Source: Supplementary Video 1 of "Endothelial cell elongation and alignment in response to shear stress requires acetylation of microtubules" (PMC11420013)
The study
The authors culture human endothelial cells with or without laminar shear stress, perturb microtubules with drugs or gene inactivation, and examine cell shape, orientation and microtubule modifications.

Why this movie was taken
It belongs to the titration of microtubule-targeting drugs used to choose working doses. Human aortic endothelial cells, labelled as confluent, were transfected with EB3-GFP (green), a marker of microtubule growth; untransfected neighbours are not labelled. Eight panels, each centred on one transfected cell: top row static, bottom row laminar shear stress (20 dynes/cm2, 48 h); whether flow was running during filming is not stated. Columns, left to right: control (DMSO), taxol (prevents microtubule depolymerization), nocodazole and colchicine (both promote depolymerization). Stated study doses: 10, 100 and 10 nM. Spinning disk confocal; methods give one image every 2 s for 2 min, denoised; no clock is printed. Scale bars appear to read 20 µm and differ in length between panels, so magnifications differ.

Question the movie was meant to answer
How does EB3-GFP distribute and move in cells under each drug, compared with control, in static and flow conditions?

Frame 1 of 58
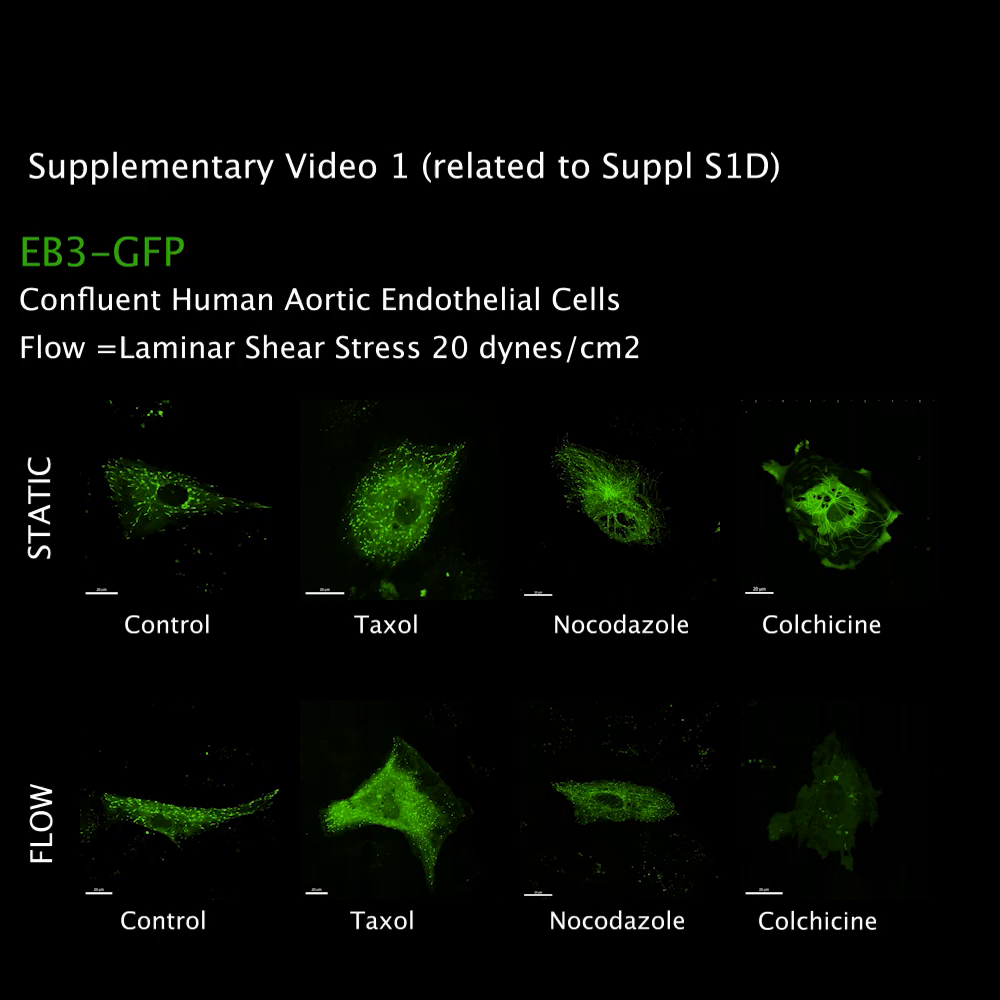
Each endothelial cell maintains a microtubule array whose plus ends alternate between growth and shrinkage. From other work, EB3 recognises the nucleotide state of freshly added tubulin, so it gathers as a short comet on a growing end and leaves as the lattice matures behind it. The experiment asks how drugs that stabilise or depolymerise microtubules alter this growth, in cells kept static or exposed to shear.

Both control cells hold many separate EB3 dashes from the perinuclear region into their tapered ends, as expected if many plus ends are growing; the sheared one is slender. Both taxol cells also carry many puncta, over a stronger cytoplasmic haze in the sheared cell, so EB3 is still binding there. In static nocodazole, EB3 marks filaments radiating from a focus beside the nucleus, probably the centrosome, with dots at the outer tips; the sheared nocodazole cell is elongated and finely speckled. In static colchicine, EB3 coats long, curved microtubules that converge beside the nucleus, so polymer persists, but high EB3 expression could cause this coating as well as the drug. The sheared colchicine cell is dim and diffuse, with round spots, a few short curved fragments and one spot beside the nucleus bearing short rays, probably a centrosome with microtubule stubs; it seems to have lost most of its array. One still cannot show growth, and each condition is a single cell.

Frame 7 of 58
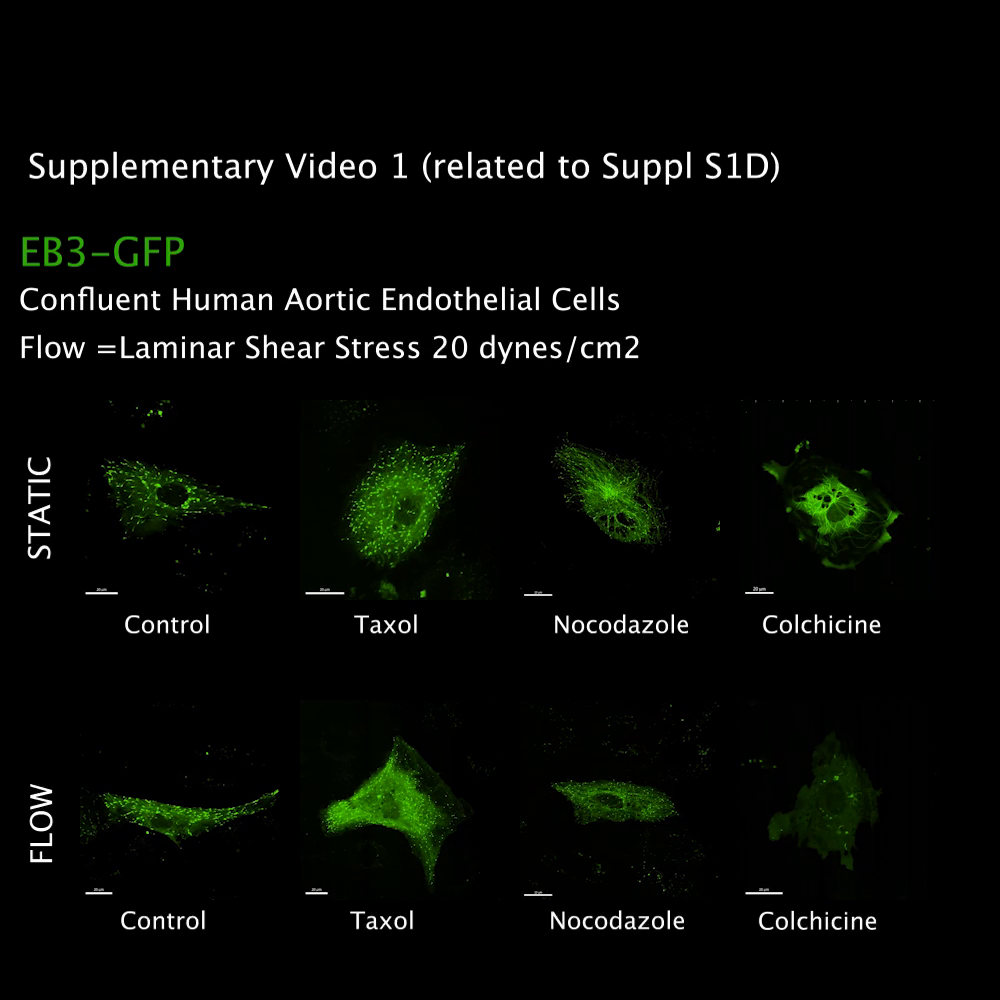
Growing plus ends travel outward through both control cells. Over about 12 s, if the stated 2 s interval applies, about two thirds of the EB3 dashes that can be followed run straight, at roughly 0.3-0.4 µm/s, and over nine in ten of these head away from the nucleus, including along the tapered ends. That speed is close to EB3 comets in another human cell line (about 0.33 µm/s, PMC8606533), and similar in the static and sheared cell. Comet abundance and cell outlines hold, so new growth probably replaces ends that pause or shrink. In both taxol cells EB3 stays on many ends, but only about a quarter make straight runs, at about 0.13-0.14 µm/s, so this dose seems to slow elongation without stripping EB3.

In both nocodazole cells most dots jitter in place on a persistent array. In static colchicine the coated, curved microtubules hold their paths, but EB3 signal starts to fall across filaments, cytoplasm and edges in the last two steps, which suggests a change of focus more than loss of polymer. The main spots in the sheared colchicine cell stay in place, which argues against travelling comets; they could be a centrosome, stable fragments or EB3 aggregates.

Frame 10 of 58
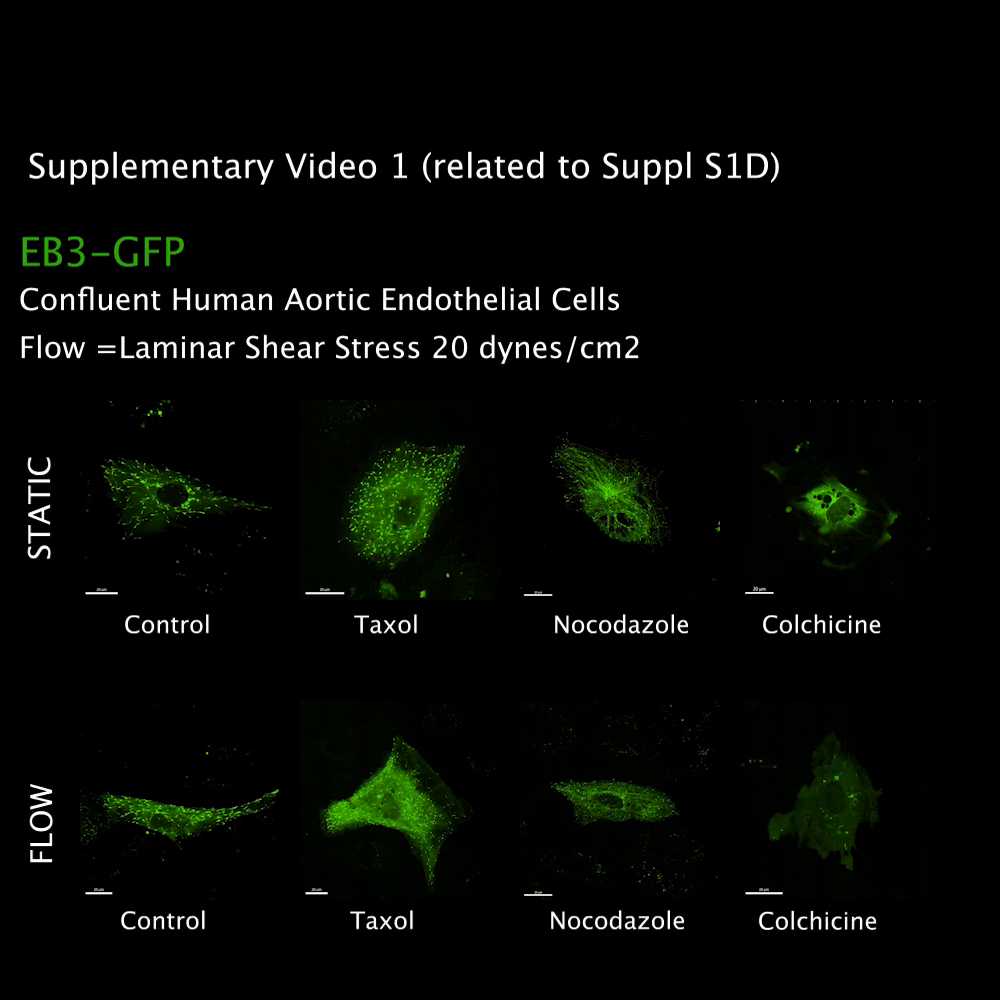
The static colchicine cell probably has not lost its microtubule array, although its outer part goes dark. The dimming that began just before continues at each step, and over about 6 s, if the 2 s interval holds, the long, curved EB3-coated filaments and the flat edges of the cell fade together. The signal over the nucleus hardly changes, the vacuole-like gaps keep their places, and a few rounded bodies become more distinct. From other work, microtubules shrink by a few µm at most in this time, so disassembly could not clear filaments tens of µm long, and it should add haze to the cytoplasm, which fades instead. A focus shift from the thin periphery up into the thicker cell body explains this better, and polymer stability in the periphery cannot be judged meanwhile.

The other cells show no comparable change. Comets keep running outward in both control cells and creep in the taxol cells, the static nocodazole cell keeps its radial array, and the sheared colchicine cell's main spots remain fixed while the cell brightens slowly.

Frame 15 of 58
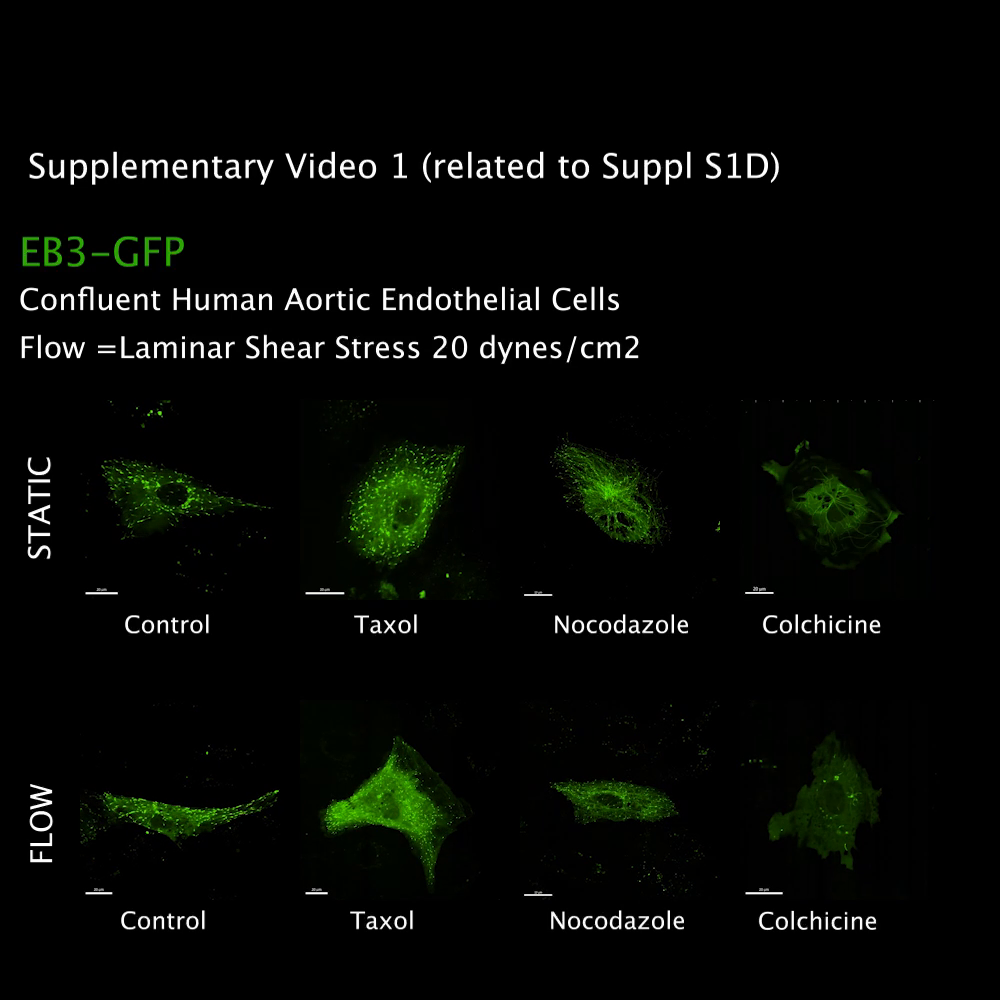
The static colchicine cell still has its microtubule array. Long, EB3-coated filaments and the flat cell edges become visible again together over about 6 s, while the perinuclear glare subsides. From other work, plus ends add only a few µm at most in that time, too little to rebuild filaments tens of µm long. This strengthens the earlier reading that the focal plane had left the thin periphery and has now returned. EB3 along the lattice therefore marks surviving polymer, and says little about how fast its ends grow.

In the sheared colchicine cell, the rayed spot beside the nucleus stays put, and its short rays become brighter and sharper as the whole cell brightens, so this is probably better focus rather than regrowth. Rays that keep the same layout favour a centrosome with a few stable microtubule stubs over an inert EB3 aggregate. Comets continue to run outward in both control cells at close to 0.4 µm/s, and more slowly in the taxol cells, while the static nocodazole cell keeps its radial array.

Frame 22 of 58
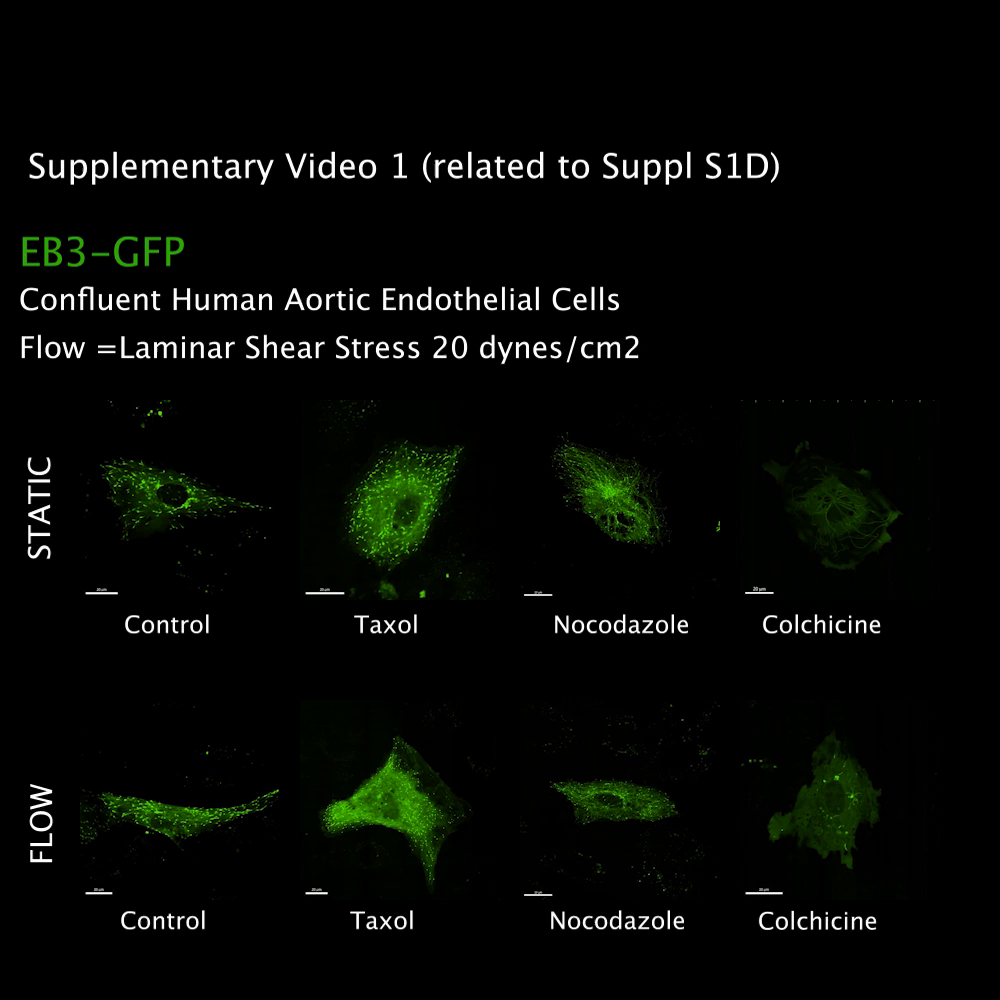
The static colchicine cell keeps its microtubule array for about another 14 s, if the 2 s interval holds. Its long, curved filaments hold the same paths around the vacuole-like gaps and toward the cell edge, and stay sharp even as EB3 signal falls by nearly half around and over the nucleus. The fall lasts about 10 s and then levels off, and one stretch of the flat edge hardly dims at all. With the filament layout unchanged and the thick part of the cell losing most, this fits the focal plane settling nearer the thin basal layer better than disassembly, although a change in illumination or display scaling could contribute.

In the sheared colchicine cell, the fixed spots persist and the one beside the nucleus keeps its short rays, modestly supporting a small microtubule-organising centre over an aggregate. The cell goes on brightening, but so do the spots over its unlabelled neighbours, so the cause is focus or illumination, not more EB3. No stream of comets leaves the rayed spot. Comets still run outward in both control cells and creep in the taxol cells, while static nocodazole keeps its radial array with only small shifts among its dots.

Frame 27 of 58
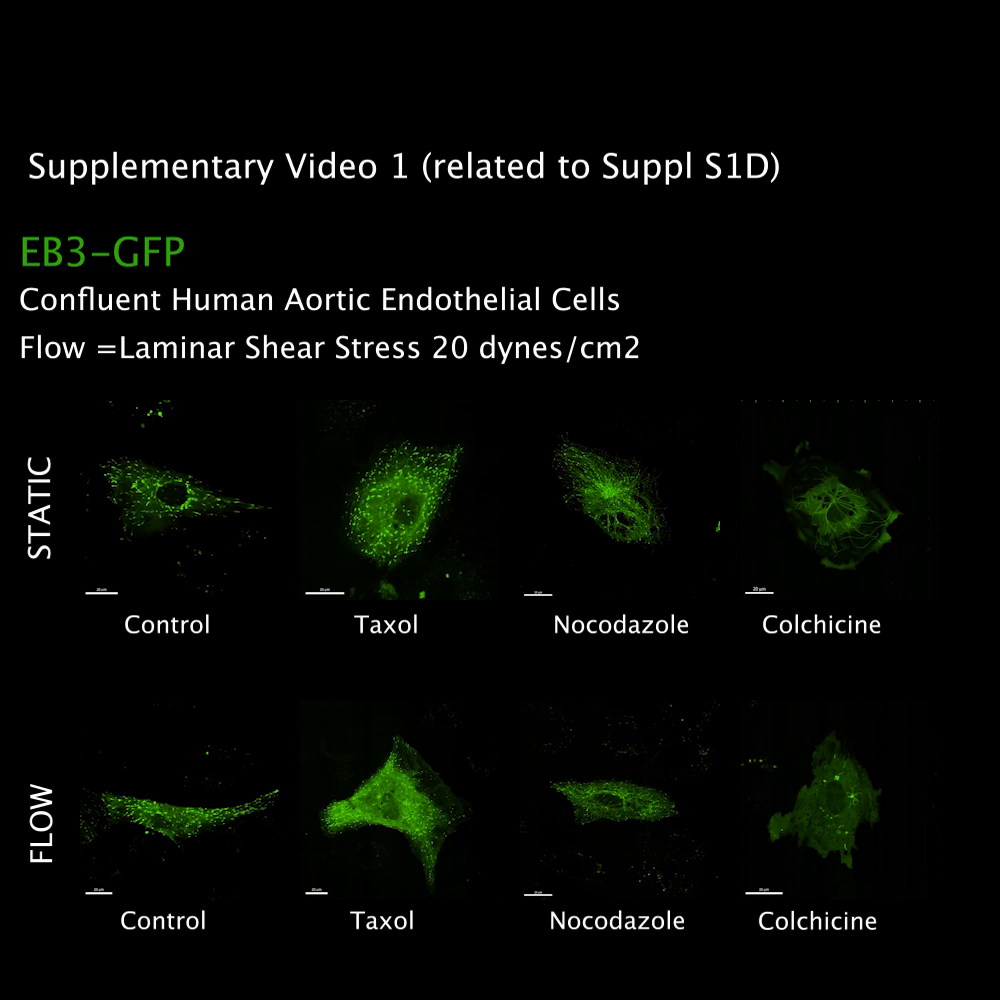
The static colchicine cell keeps the same microtubule array while its EB3 signal recovers, so the earlier dimming was not lasting loss of polymer or of EB3. The signal climbs at every step, by nearly half in about 10 s if the 2 s interval holds. Filaments, cytoplasm and most of the flat edges brighten together, though one corner of the cell stays dim, and the filaments keep their courses around the vacuole-like gaps. New growth would extend ends locally, and bleaching would not reverse, so drifting focus fits best, with illumination or display scaling possibly contributing.

In the sheared colchicine cell, the spot beside the nucleus and its short rays stay fixed, with no visible outward stream of comets. In both control cells about two thirds or more of the EB3 comets that can be followed run straight at nearly 0.4 µm/s, mostly away from the nucleus, while in the taxol cells fewer ends move and at well under half that speed. The static nocodazole cell keeps its radial array, with only small changes among its peripheral dots.

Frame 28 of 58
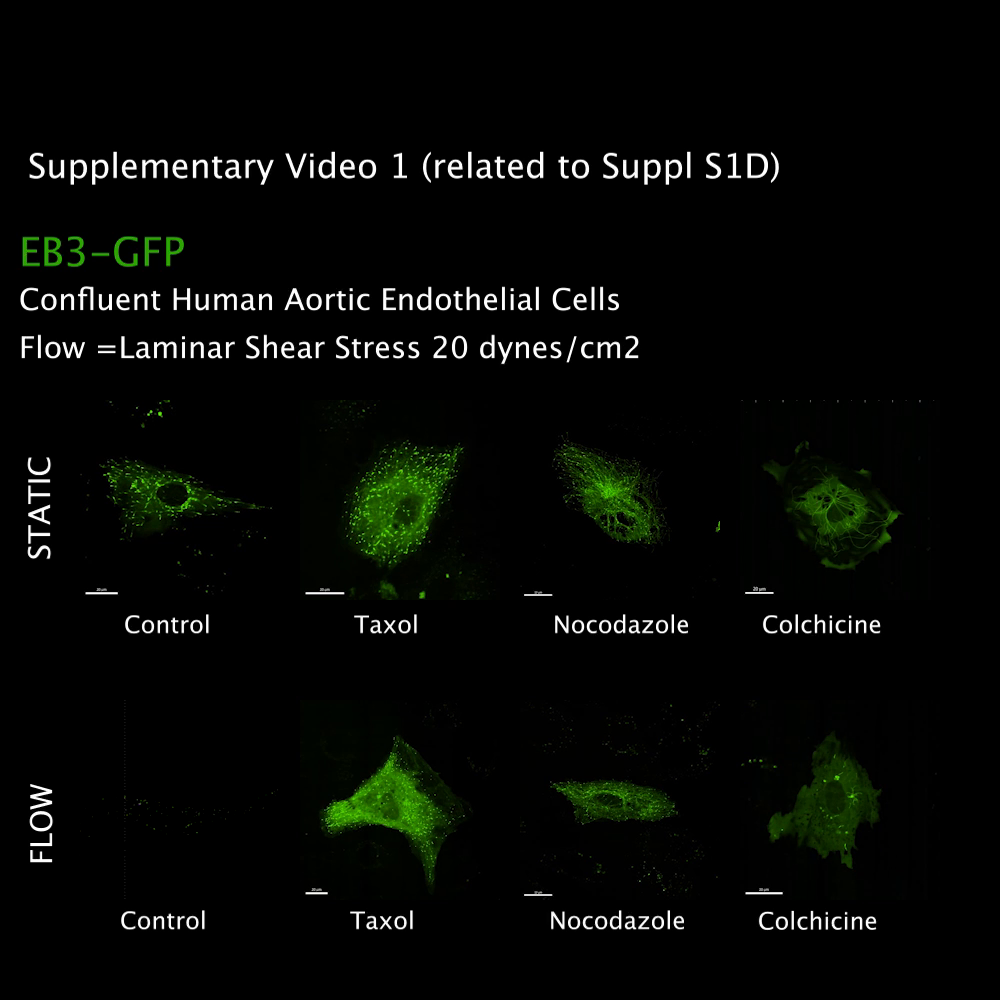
The sheared control cell has almost certainly not lost its growing microtubules, although nearly all its EB3 signal disappears in one frame step, about 2 s if the stated interval applies. Faint dots still trace its slender body and tapered end, so the cell has neither detached nor rounded up. From other work, EB3 can leave a plus end within seconds when growth stops, but that would release it into the cytoplasm and raise the haze there, whereas here comets and haze vanish together. The panel's scale bar disappears as well, which points to a blank or badly scaled frame or a break in the clip, so this frame says nothing about plus-end growth under shear.

The neighbouring sheared taxol cell keeps its puncta and haze, and EB3 dashes again rearrange in the static control, consistent with continued turnover. The nocodazole and colchicine cells keep the patterns already described.

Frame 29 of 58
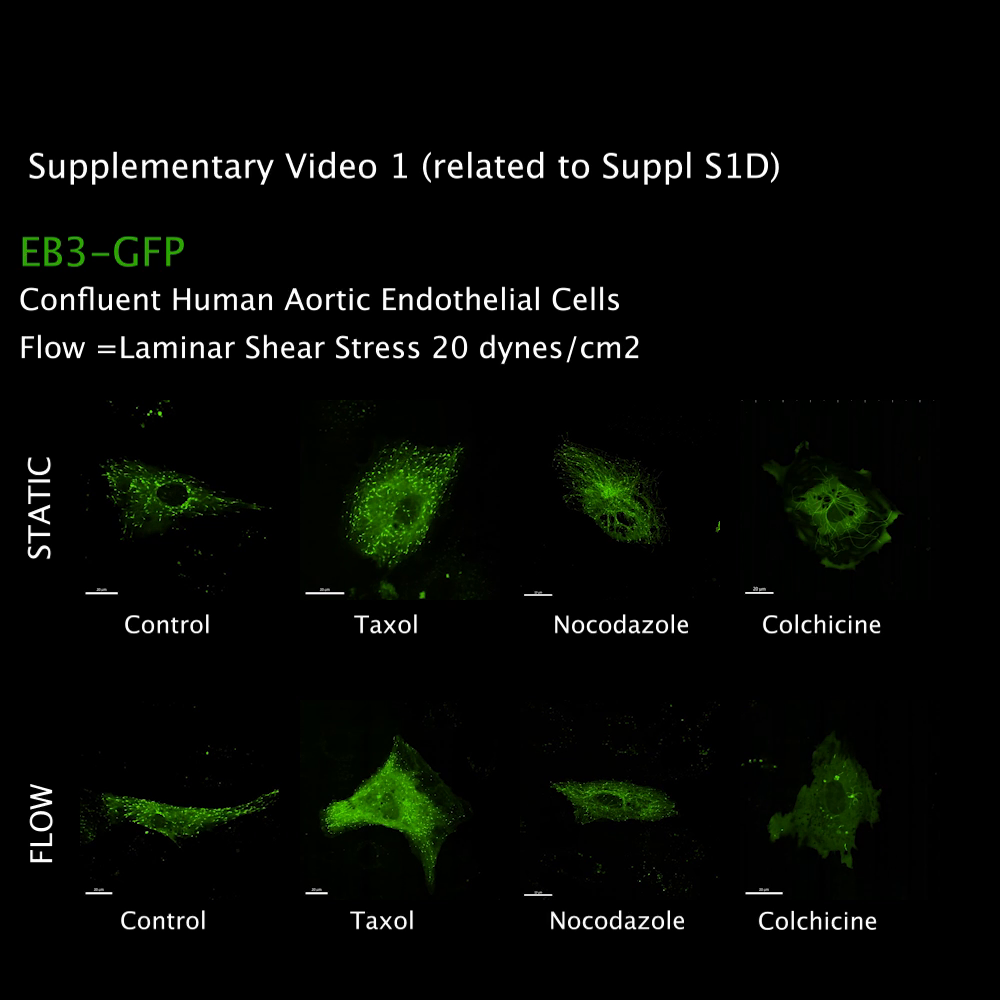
The sheared control cell still has its full set of EB3-marked microtubule ends, because dense dashes, cytoplasmic haze and slender outline all return in one frame step, along with the scale bar. From other work, plus ends resuming growth after a real arrest could regain EB3 comets within seconds. However, that would not restore the haze and scale bar as well, so the missing image was blank. The clip does not restart: most comets that were moving before the gap reappear about two steps further along their paths, so growth went on at its usual pace and time in this panel stays continuous.

In the cell's long tapered end, most dashes lie along the cell axis, and those followed before the gap moved almost all toward its tip. Microtubules there therefore run lengthwise with plus ends pointing outward. Comets in the static control advance again, while the taxol, nocodazole and colchicine cells show no clear change in their overall patterns.

